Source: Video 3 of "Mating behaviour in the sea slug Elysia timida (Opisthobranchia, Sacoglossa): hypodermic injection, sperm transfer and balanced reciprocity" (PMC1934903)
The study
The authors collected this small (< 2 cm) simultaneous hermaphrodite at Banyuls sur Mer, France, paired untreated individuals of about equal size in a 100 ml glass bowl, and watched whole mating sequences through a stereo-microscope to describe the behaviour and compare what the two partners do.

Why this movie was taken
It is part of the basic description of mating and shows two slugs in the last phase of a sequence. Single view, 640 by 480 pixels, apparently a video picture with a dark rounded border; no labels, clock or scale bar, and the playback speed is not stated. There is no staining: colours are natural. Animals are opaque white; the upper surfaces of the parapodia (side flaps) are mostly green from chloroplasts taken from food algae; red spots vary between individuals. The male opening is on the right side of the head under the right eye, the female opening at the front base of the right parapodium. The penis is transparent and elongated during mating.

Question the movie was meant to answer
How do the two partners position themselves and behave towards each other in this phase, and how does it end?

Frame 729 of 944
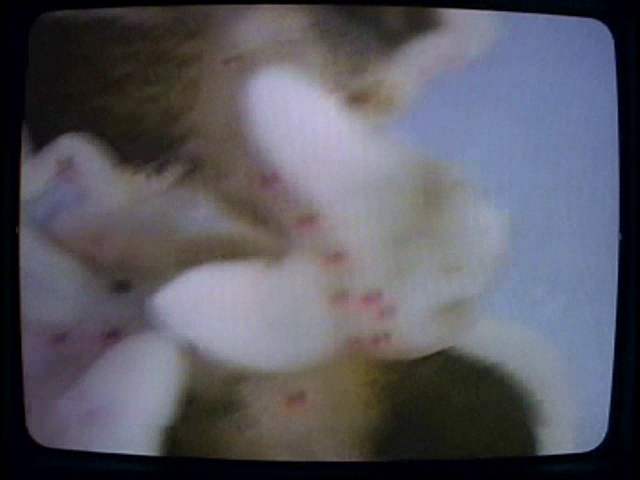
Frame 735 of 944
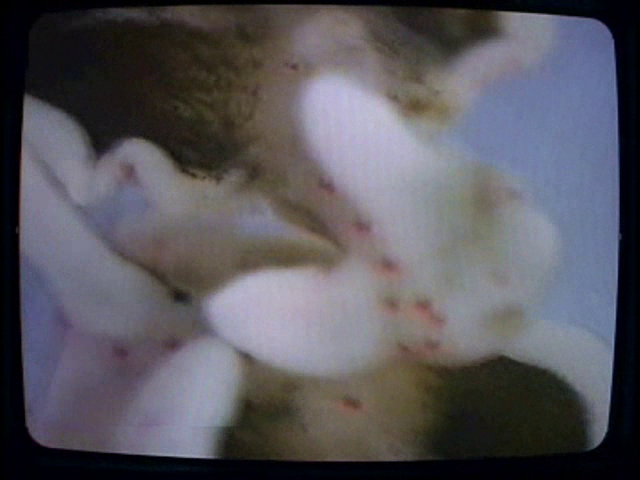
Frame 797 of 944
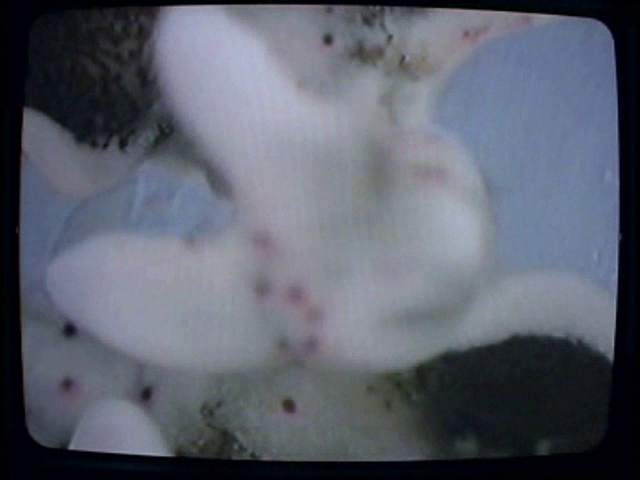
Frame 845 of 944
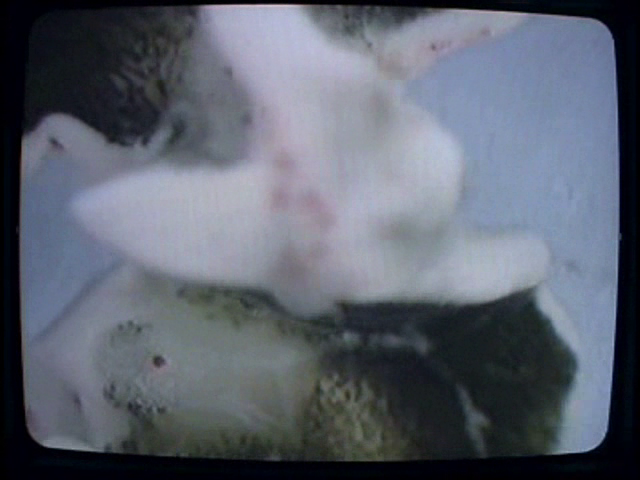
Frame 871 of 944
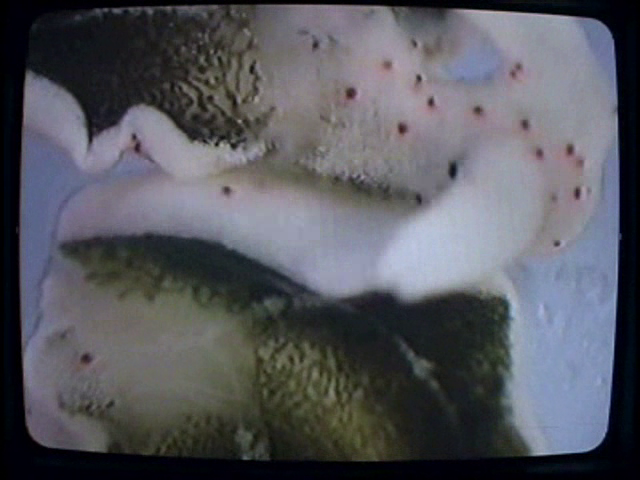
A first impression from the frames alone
Clear two-edged band bridges the two animals just before release: probable everted penis. Seen: two thin outlines, with the background showing through, span the gap at 754-797 while the heads shift. Known: the penis is transparent and elongated, the male opening lies under the right eye, and the female opening lies at the front base of the right parapodium. Inference: the band is probably the partner's penis spanning that route. Neither end, insertion nor sperm flow is resolved, and a mucus sheet is possible.

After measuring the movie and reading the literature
Clear band between mating slugs: probably the penis
In one filmed pair of sea slugs, a see-through grey band lies in the gap between the animals just before they part; it is most likely one slug's extended penis, which the authors already say is inserted into the partner at this stage, although neither end of the band can be seen.

What could not be tested comes first. Neither end of the band is visible (0 of 2), the lower slug leaves the frame before its penis could be seen free, and only one pair was filmed in this phase. Insertion and sperm flow are therefore untested, and one mechanical test came out against a stretched tube.

Two Elysia timida lie right side to right side, head to tail. From about frame 753 the heads shift and a gap opens between the upper slug's right flank (A) and the lower slug's right eye (B). A grey, see-through band with a dark left outline and a bright right one lies there until about 807-811. It is real: blue minus red is 12-27 in it, 35-41 on its left and 20-40 on its right, and both edges move with B's eye and A's fringe. 'Bridging' is only partly supported, because the upper end goes behind A's parapodium base and the lower end merges with skin near B's eye or hides behind A's rhinophore.

The best reading is B's everted penis directed toward A's female opening, about 65%; insertion about 50%. The route fits the stated anatomy. The same movie holds a control the first reader missed: after separation a tapered translucent flap hangs directly under A's right eye, with a like colour contrast in 5 of 5 measured frames. Of two other movies, one clearly shows a pale tapered tube from this site and one probably shows a transparent tongue; neither shows the final phase.

Against it, the span grows from 148 to 193 pixels while the width grows from 59 to 71, and a scale change of about 7% explains only part. The band is also wider than A's flap, about 45-50 pixels. Thin neck skin of B (about 22%) and mucus (about 9%) stay open. The bowl's own motion could not be measured reliably.

The paper already covers the event. It calls the penis transparent and elongated, cites this movie for insertion into the female aperture, and captions it 'Final sperm transfer'. Figure 1C draws the organ on a like route during hypodermic transfer; 1G leaves it unmarked; Figure 7 plots final transfer times. The nearest other paper opened, on Siphopteron, describes translucent penises inserted reciprocally (PMC3425583).

So the sighting is sound, its identity probable but unproved, and the content is what the movie was published to show. What is left is a timing detail in one animal. Low interest.

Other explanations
1. Thin skin of B's neck or cheek, about 22%. For: the base merges with tan skin at 741-769, the width does not shrink when the span grows, and B's neck is never seen uncovered after release. Against: two clean edges reaching A's flank, grey and not tan.
2. Mucus sheet or strand, about 9%. For: clear, extra bright lines to its right, and a width change, which the first reader listed as a refuting sign. Against: both outlines persist, and no tearing or floating is seen.
3. A's foot margin or parapodial underside, about 3%. Against: A's flank at 913-933 shows no other flap than the one under the eye.
4. Bowl mark, reflection or compression artefact, about 1%. Against: moves with the slugs and differs in colour from both sides. The bowl's own motion could not be measured reliably.

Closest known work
PMC1934903 (source, opened in full): same species, movie, organ and event; left as new: only the location of the visible band and of A's still-everted organ in particular frames. PMC3425583 (passages opened): Siphopteron quadrispinosum, Fig. 1 caption describes largely translucent penises everted at the right front of the head and reciprocally inserted; same kind of view, different order and an armed penis. PMC3898781 (passages opened): E. timida in culture mates as previously described by the source; no organ detail. PMC3984499 (passages opened): only lists the source in its references. Six searches gave nothing closer.

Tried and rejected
Width series in a check: edge finder jumped, discarded; a check used only to about 781. Bowl-motion control: patches in checks unreliable, so not used for the claim. Flap colour in checks was sampled at wrong points or rows; repeated on checked rows in a check. Tracking B's penis after release: impossible. A duct or sperm in the band: the bright right line could not be told from an edge reflection. Thinning under stretch: tested, came out against.

